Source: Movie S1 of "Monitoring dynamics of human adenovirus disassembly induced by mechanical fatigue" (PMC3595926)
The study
The authors image single adenovirus particles on mica, in buffer at 20°C, by atomic force microscopy (AFM) in jumping mode at about 100 pN, below the force that ruptures the capsid. Each scan both images and mechanically loads the particle. They compare mature (wild-type) particles with the immature ts1 mutant.

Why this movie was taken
It is the wild-type example, one mature human adenovirus type 5 (Ad5GL) particle scanned repeatedly, 61 times in 174 min (about 2.9 min per image). There are no fluorescent markers; the signal is surface height. Original scans were 300 × 300 nm, 128 × 128 points; nominal particle diameter is 88 nm facet to facet. Particles lie with a triangular facet facing the tip; pentons are the capsomers at its vertices. The title card says 3D rendered topography. The file ends with a cumulative map: darker grey means material removed sooner; red, green and blue contours mark early, middle and late removal.

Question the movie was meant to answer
How, where and when does the shape of a mature particle change during repeated scanning?

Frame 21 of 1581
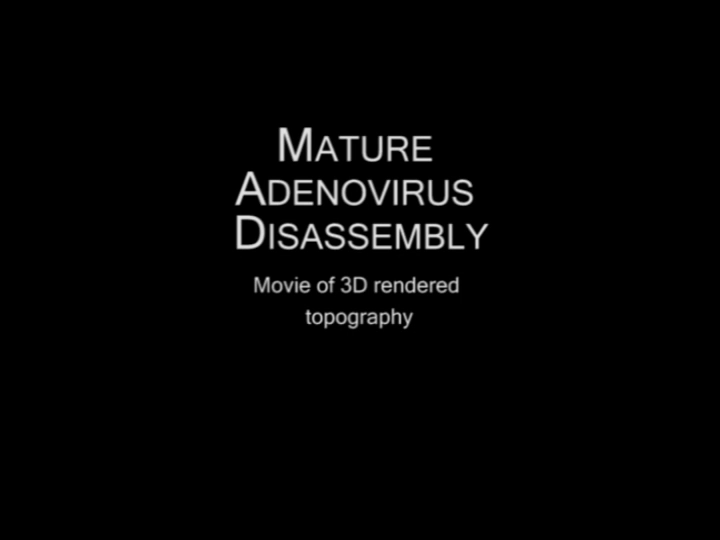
The system is a single mature human adenovirus 5 particle, a protein shell built to protect its genome outside the cell and come apart in steps during entry. From other work, 240 hexon trimers form the facets of the icosahedral capsid, and a penton, a pentameric base carrying a fibre, plugs each of the 12 vertices. Minor proteins, including IX outside and IIIa, VI and VIII inside, brace this shell around double-stranded DNA condensed by basic core proteins. During maturation the viral protease cleaves several minor and core precursors, which loosens internal contacts and primes the particle. In infected cells, uncoating begins with loss of fibres and pentons, and released protein VI helps rupture the endosome; the ts1 mutant keeps its precursors uncleaved and fails at this step.

Here no receptor, acid or cell acts on the virus. Instead, the AFM tip presses it repeatedly at about 100 pN, too gently to break it in one push, so any losses should reveal which contacts fatigue first. The vertices are the likely candidates, since each penton sits among five neighbouring hexons in a distinct, strained environment.

The title card announces disassembly but shows no particle yet, so whether the capsid starts intact, with all visible pentons present, cannot be judged from this frame.

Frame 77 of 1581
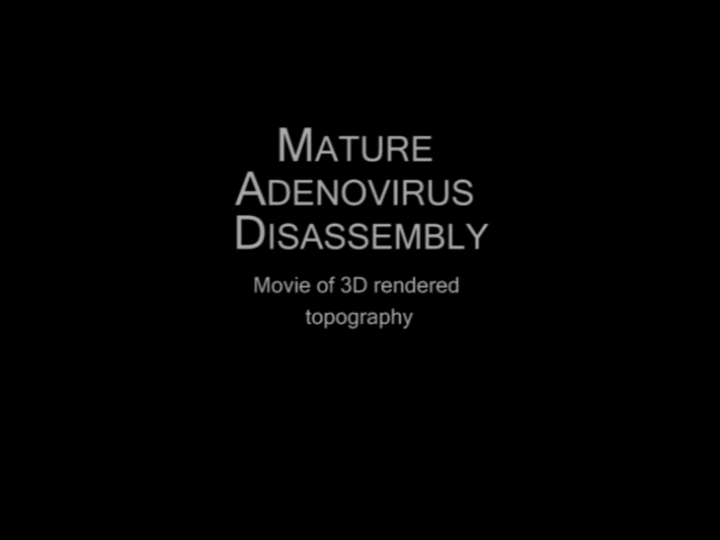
The virus has not appeared yet: the title card is only fading out, so no scan has been shown and nothing can be said about the capsid's starting state or any loss from it.

When the particle does appear, its surface height will report the outer protein shell, not the DNA or core proteins beneath, unless a breach exposes them. A local drop at a vertex would fit a lost penton, while a wider drop across a facet would point to hexons leaving. A general lowering of the whole particle could instead mean flattening or collapse, without capsomers being removed. Successive scans are about 2.9 minutes apart, so a capsomer that leaves between them will seem to vanish in one step, and the movie cannot tell whether it loosened gradually first.

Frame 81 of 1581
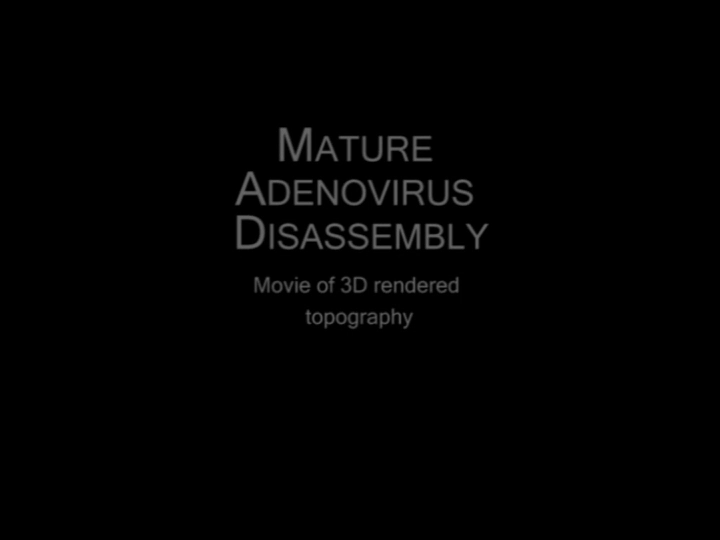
The adenovirus particle is still not shown: only the title fades further, so no capsid change can be reported and this interval tells us nothing about how the shell responds to load.

The loading that awaits it is many small pushes rather than one. In jumping mode the tip touches down at each image point, about 2.3 nm apart here, so a particle 88 nm across would take roughly a thousand touches per scan. Each is too weak to rupture the shell, but could briefly lower the energy barrier holding a capsomer to its neighbours, letting thermal motion at 20°C occasionally finish the break. If fatigue works this way, losses should be scattered in time, come first at the weakest contacts, and become easier once a missing capsomer leaves its neighbours less supported. That is a prediction for the scans to test, not something seen yet.

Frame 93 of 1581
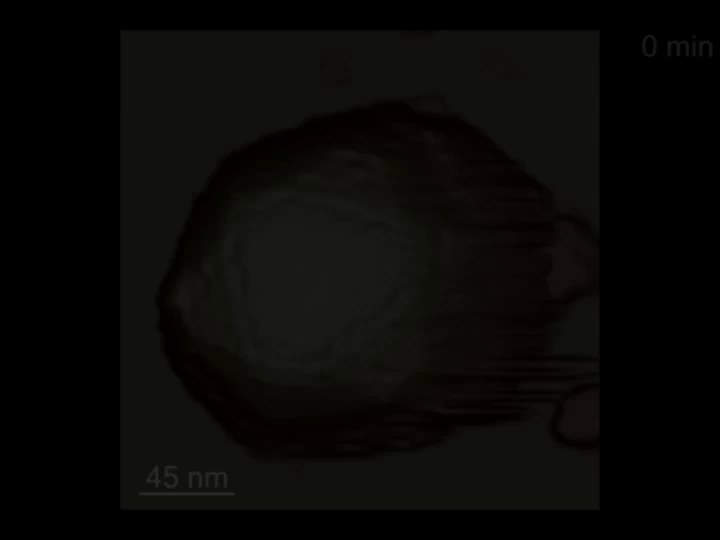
The mature adenovirus now appears at its 0 min starting state, a largely whole, raised shell with a broad, roughly triangular summit. That fits a facet facing the tip, with its protein lattice still supporting the top, and no large breach is evident. The fade-in hides fine relief, so whether all three pentons at the facet's vertices are in place remains open.

The virus looks about 170–190 nm across by the scale bar, twice its real 88 nm. Part of that excess is expected, because the sides of the tip touch the virus before the apex does, but the scale of the rendering could add to it. Either way, the tip meets the particle at more than my thousand points per scan, probably a few thousand, many on its flanks.

Streaks along one flank suggest unstable contact there, perhaps from imperfect tip tracking or a mobile fibre. Low lumps already lie on the mica beside the virus; they could be stray protein or debris, so they cannot be counted as losses caused by later scans.

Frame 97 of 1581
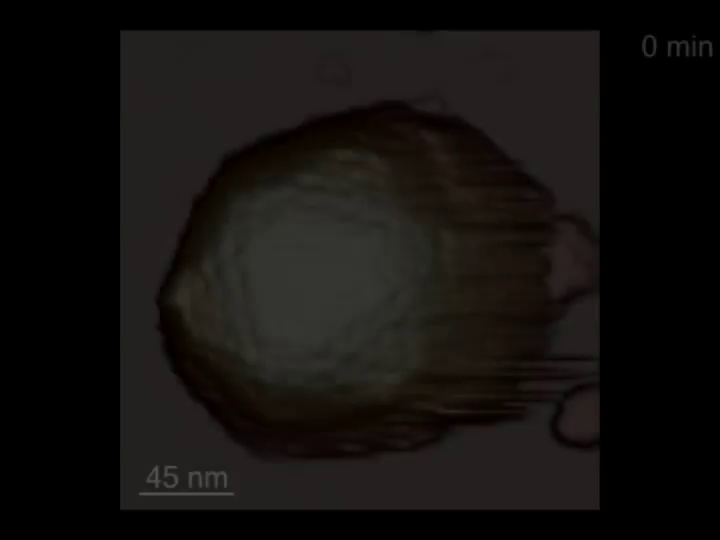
The adenovirus has not changed: the clock still reads 0 min, and this is the same first scan becoming brighter, so no new round of loading has acted on the capsid. The apparent gain in relief cannot be read as swelling or stiffening.

The clearer view supports a shell that starts largely whole, with its summit still continuous. On the side opposite the streaks, the virus tapers to a point bearing a small raised patch, which could be a vertex region, though tip broadening on the flank prevents identifying a penton there. Individual hexons are not resolved on the summit either, so early losses will have to be recognised as local drops in height from this baseline, rather than by counting capsomers.

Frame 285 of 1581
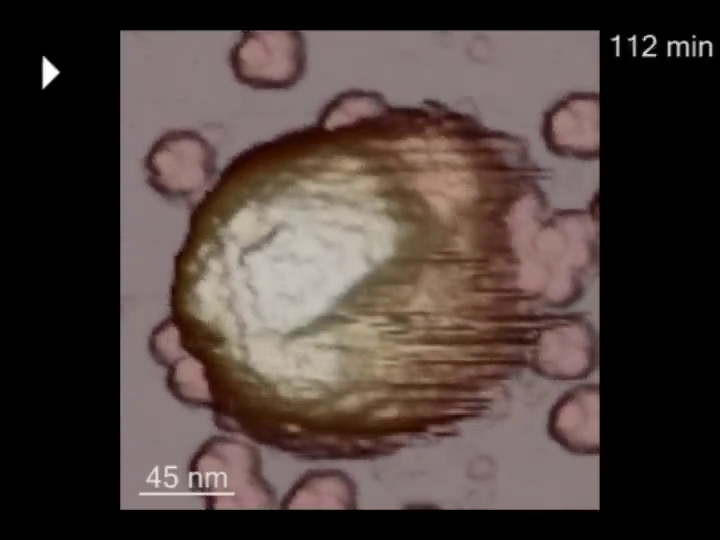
The adenovirus capsid is now coming apart from its vertices inward, slowly at first and then fast. Between 17 and 25 min small dips appear at three corners of the upper facet, the clearest away from the streaked flank; all fit penton loss. By 45–50 min the pointed, patch-bearing side has blunted, though a changed tip could explain that. The dips then persist with little spread. From about 64 min the corner nearest the streaked flank opens into a notch. This one grows: by 81–84 min the neighbouring flank has dropped, and by 112 min the loss cuts across the summit along a straight edge.

A loose lump, much like those on the mica, sits on the facet beside this front at 84 min and has left the summit by 90 min. It is probably shed capsid protein caught on the shell, though its source is not seen. A capsid missing a penton leaves the surrounding hexons with fewer contacts, so each later loss probably becomes easier; the straight edge could mark separation along a hexon row. Lumps accumulate on the mica meanwhile, so many are probably shed capsomers or small clusters, although some lay there initially. Stronger streaking beside the breach suggests loosened protein. Much of the remaining shell still stands high, arguing against general collapse.

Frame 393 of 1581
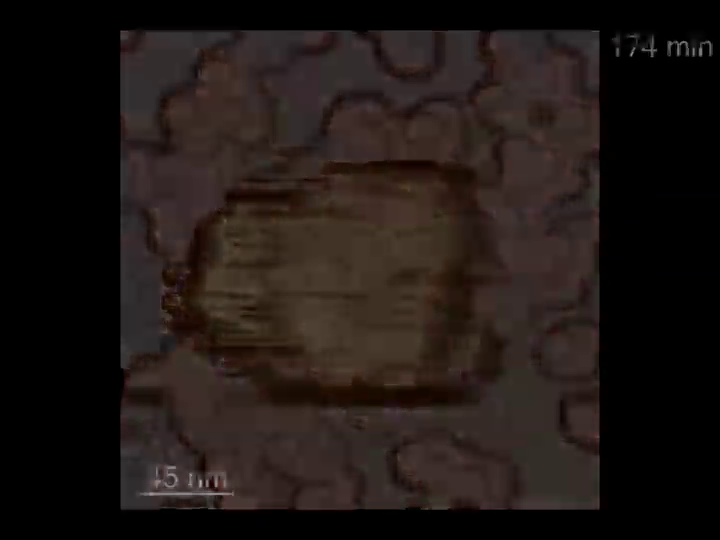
The adenovirus loses the rest of its upper shell, ending as a low, flat-topped remnant by 171 min. The summit survives as a shrinking island: one flank starts to sink at 118 min and has fallen by 124 min, the high plateau persists through 135 min, then it dwindles at 149 min and is nearly gone at 160 min. Loss spreads from the existing breach toward the opposite side, where the last high protein remains, as expected if hexons at a broken edge have fewer neighbours holding them.

A broad patch of low material appears beside the sinking flank at 124 min, and clustered lumps then crowd the mica, so protein is probably leaving in groups as well as singly. The remnant could be lower shell plus exposed DNA–protein core, but height cannot separate them, and some late lowering may be core collapse or spreading. The straight edge at 112 min had become rounded by 124 min, so it is only weak evidence for cleavage along a hexon row. The final darkening is only a fade-out.

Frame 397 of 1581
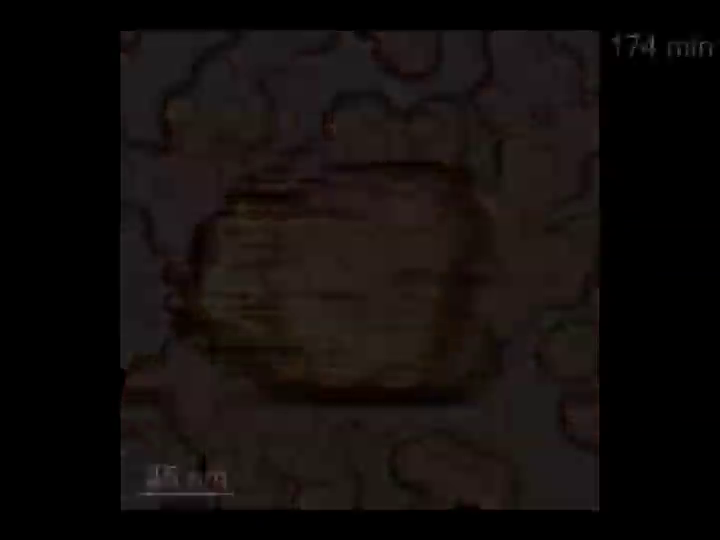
The virus shows no further loss here. Its clock stays at 174 min, the last scan, and the deepening darkness is a fade-out, so the faint differences among the lumps on the mica cannot be read as capsomers moving.

The endpoint is incomplete disassembly. After 61 scans a broad, low remnant still stands above the surrounding material. By the scale bar it spans roughly 150 by 115 nm, clearly less than the original particle, although a lower object is also broadened less by the tip. The lower part has outlasted the upper facet, probably because it adheres to the mica and was sheltered from direct tip contact until the protein above it was gone. Its survival need not mean that its capsomer contacts are stronger. Streaks now lie mainly on the formerly pointed side, not on the flank that was unstable at the start, so unstable contact is not tied to one persistent weak site. Height alone still cannot say how much of the remnant is shell and how much is DNA with its core proteins.

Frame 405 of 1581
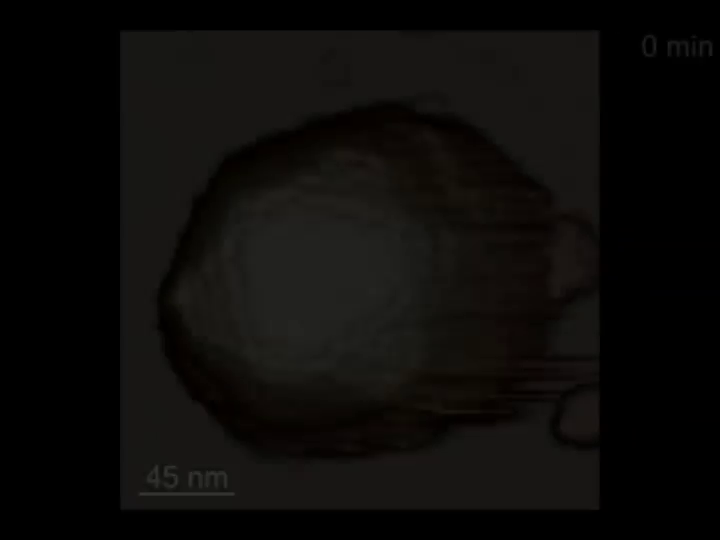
The adenovirus has not rebuilt itself: the clock resets to 0 min and the movie replays the same first scan, recognisable by the pointed, patch-bearing side, the streaked opposite flank and two low lumps beside it.

Seeing both ends of the experiment together sharpens what fatigue did. The particle began on nearly bare mica and ended in a crowded field of lumps, so most of that material arrived during scanning. Its arrival as the capsid shrank makes shed protein the likely main source, although adsorption from the buffer cannot be excluded.

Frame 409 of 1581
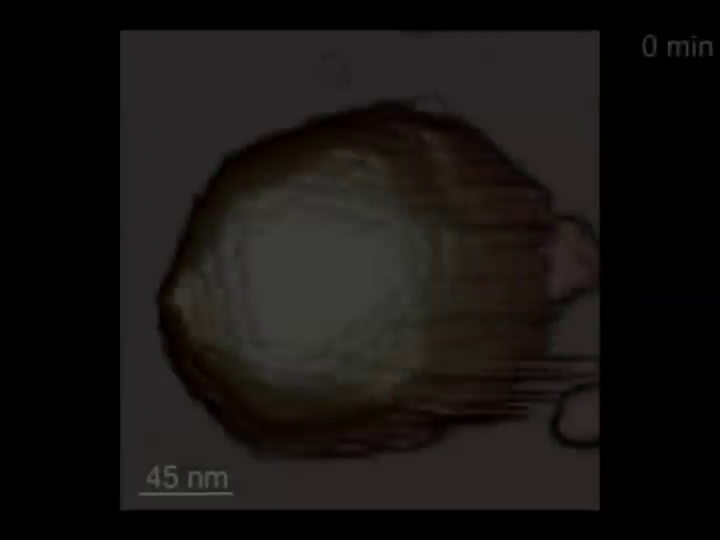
The adenovirus capsid did not change here: the clock stays at 0 min and the same first scan of the replay is only fading in. This is the same particle shown again, so a second viewing cannot serve as an independent test of the order of loss.

One caution for that second viewing concerns the middle of the upper facet. The summit is almost featureless at its centre, while finer relief shows around its rim. A smooth hexon lattice blurred by the tip could look like this, but so could a height scale that saturates near the top. If it saturates, a slight sinking or a shallow loss at the facet centre could go unseen while losses at the corners stand out. My vertex-first reading therefore rests on the local dips by 25 min and the notch from 64 min, and does not show that the central hexons were unaffected in that period.

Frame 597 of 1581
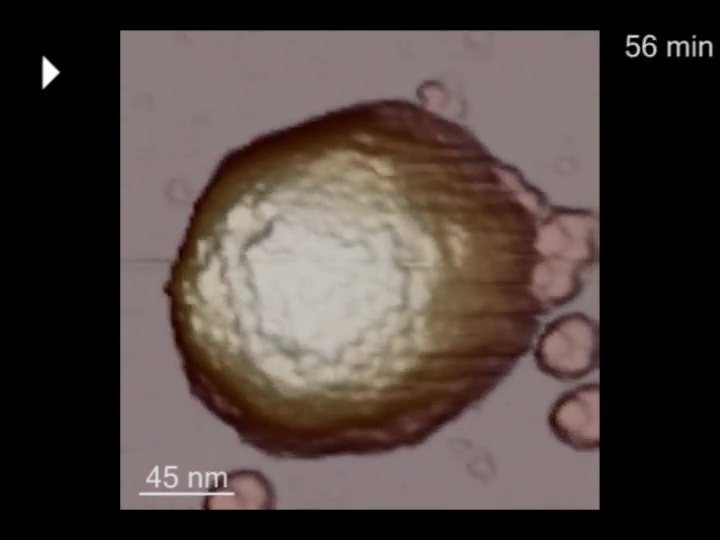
The capsid is losing pentons while its hexon shell largely holds. The authors mark penton release at all three corners of the upper facet: at 11 min next to the streaked flank, at 17 min at a second corner, and at 22 min at the third. The local dips fit single capsomers leaving, and all three have gone within about eight scans. In later work mature particles kept a visible penton for 26 images on average (PMC10081844), so these losses came early, though a single particle can do that by chance.

Through 56 min the summit stays broad, its edge most indented at the 17 min corner, so an empty vertex does not immediately unzip the facet, and neither do three. Neighbouring hexons, probably still cemented by minor proteins, keep it standing.

The raised patch on the pointed side fades between 22 and 56 min. It lies across the edge joining the 17 and 22 min corners, so it could be a vertex of the adjoining facet, though nothing marks it as a penton loss. Another lump also appears on the mica, but cannot be matched to a lost penton.

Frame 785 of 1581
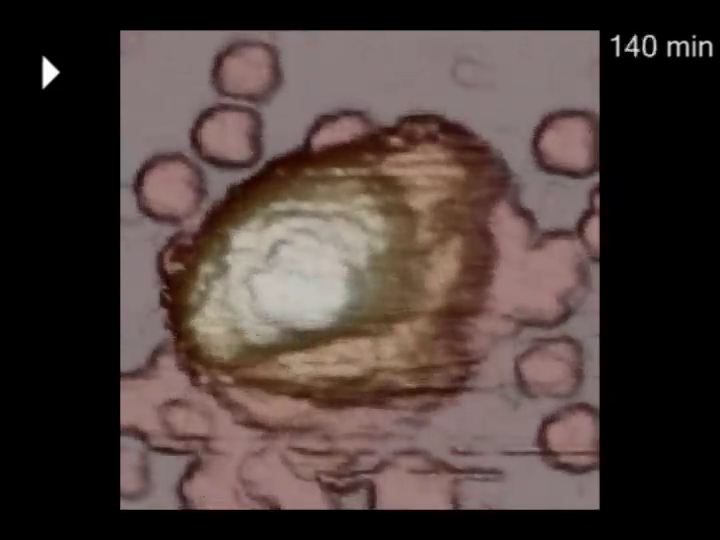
The shell has passed from losing single pentons to crumbling, probably as hexons leave. The authors mark the start at 70 min, when a notch already visible from about 64 min cuts the rim of the upper facet. It opens at the corner whose penton left at 11 min, so the wall begins to fail beside the oldest empty vertex. It changes little by 79 min, but by 84 min the flank beside it has dropped to a lower terrace, while a loose lump sits briefly on the facet near the front. By 107 min the marked front runs along that whole side. Another flank gives way by 121 min, leaving a small high island at 140 min. Matching scans carry clock times up to about 5 min later here than in the first viewing, so these times are good to one or two scans.

Hexons at the front have neighbours missing on one side, so each loss probably exposes the next. The indentation at the 17 min corner, across the facet, hardly spreads through 107 min, so an empty vertex alone does not fix where crumbling begins.

Rounded lumps of similar apparent width multiply on the mica, fitting shed capsomers blurred by the tip. The low sheet by the fallen flank could be capsomer clusters or spilled core.

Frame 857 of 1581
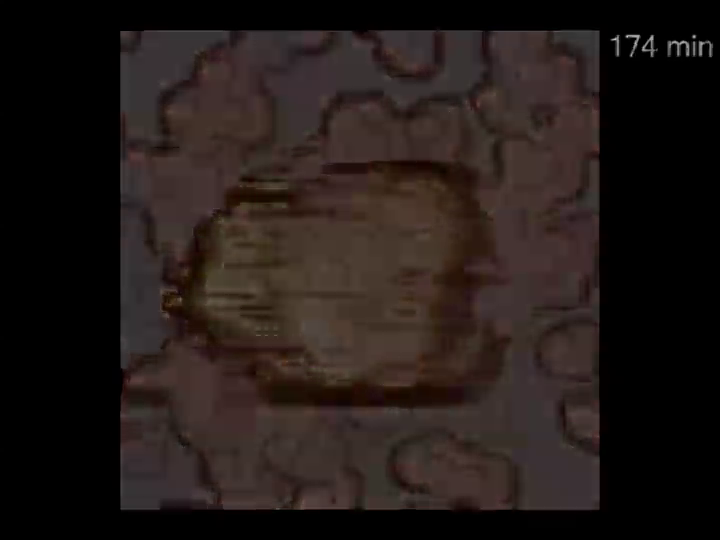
The capsid's last upper island holds, then gives way abruptly, as expected of a structure that has lost most of its lateral support. It still stands high at 146 min, but by 154 min the part facing the collapsed flank has dropped. Only a slightly raised patch remains at 160 min, on the side farthest from that flank, and it persists through 174 min. The breach has therefore consumed the upper shell directionally, and further loss is slow.

Lumps on the mica multiply again between 146 and 154 min, as the island falls, much as they crowded beside the other flank when it gave way. That coincidence strengthens shed capsomers as their source, although released core material could contribute. Many later show a small cap inside a wider outline, suggesting a changed tip shape, so their widths cannot identify single hexons.

The broad, nearly level remnant probably combines lower shell and exposed core. The straight side at 174 min lies along a scan disturbance that runs onto the mica, so it is not evidence of cleavage, and my earlier remnant dimensions are less reliable.

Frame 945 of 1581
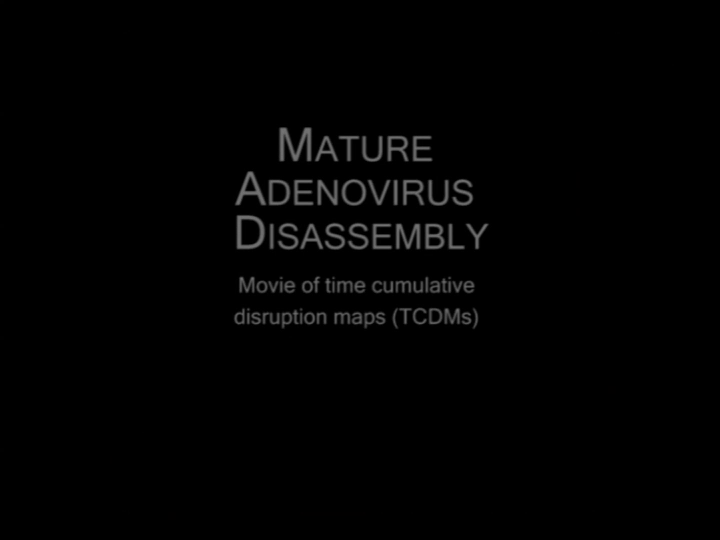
The adenovirus shows no new change here: its 174 min remnant has given way to a title announcing time cumulative disruption maps, which chart where and when material was lost.

If these maps follow the same particle, they can test the two-stage reading. Pentons leaving alone should give small, separate early patches at the three marked vertices, with the hexons between them spared. Crumbling should then appear as a patch starting at the 11 min vertex, where the notch opened, and widening across the facet, because each hexon lost leaves the next less supported. Early patches scattered over the facet centre would weaken the idea that vertices fail first.

The maps will still rest on surface height, so a capsomer leaving, a shell fragment sinking and exposed core collapsing could all register as disruption. They would reorganise the evidence from one virus, not provide an independent repeat.

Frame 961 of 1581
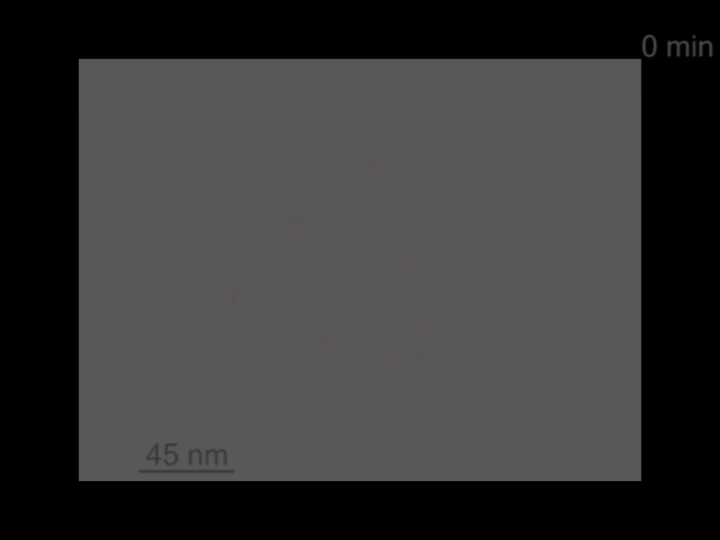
The map records no adenovirus disruption yet: at 0 min it is uniformly blank because the first scan is the reference for later losses. This does not show that the capsid began intact, since a penton already missing would register as no change.

A faint icosahedral outline, a model rather than measured relief, sets one triangular facet toward the tip, with a penton position at each of its three corners. The facet's edges measure about 57 nm by the scale bar, close to the 58 nm expected for a capsid 88 nm across, so the outline shows the virus near its true size. By the bar on the relief, the three marked penton dips stood 73–78 nm apart. Tip broadening should not spread dips on the summit so far, so the relief is probably enlarged against its bar and its 170–190 nm width overstates even the tip-broadened particle. From other work, each facet carries 12 hexons (PMC4246237). Losses within this triangle can therefore be assigned to corners or hexon lattice more safely than losses beyond it, where tip contact with the flanks blurs position. The two-stage reading remains untested.

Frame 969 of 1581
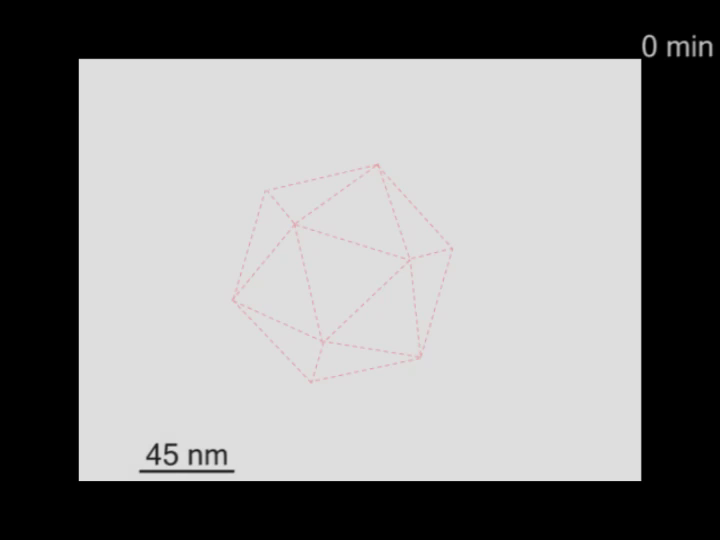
The adenovirus map still records no loss. The clock stays at 0 min and the field only brightens evenly, so this is the blank reference fading in, with no disruption at any corner or on the facet.

The clearer icosahedral model shows what the tip could reach. It draws nine of the twelve vertices: three pentons at the corners of the upper facet and six around the flanks. In an undeformed 88 nm capsid, only three of those six lie above the equator, about 34 nm below the upper facet, one across each of its edges. The raised patch that faded between 22 and 56 min could therefore have been such a vertex, as I suggested, but the model alone cannot confirm it. The upper three pentons probably meet the tip most directly, so their early loss may reflect exposure to load as well as weak bonding to neighbouring hexons.

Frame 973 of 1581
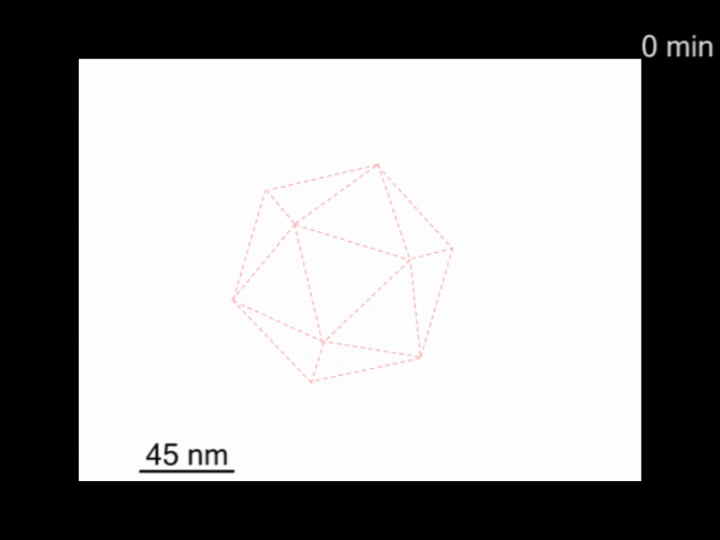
The adenovirus still shows no disruption: the clock stays at 0 min and the map has only finished fading in. With the blank reference now at full brightness, any later grey should represent recorded loss.

The icosahedral model also shows where the map will be blind. Three of the six flank vertices, those lying outward from the upper corners, would sit about 10 nm below the middle of an undeformed capsid. A blunt tip would probably meet the steep shell above them first. Pentons there could leave without leaving a clear mark, so the map can compare vertices with hexon lattice reliably only on and near the upper facet. It cannot establish how many of the twelve pentons the particle lost.

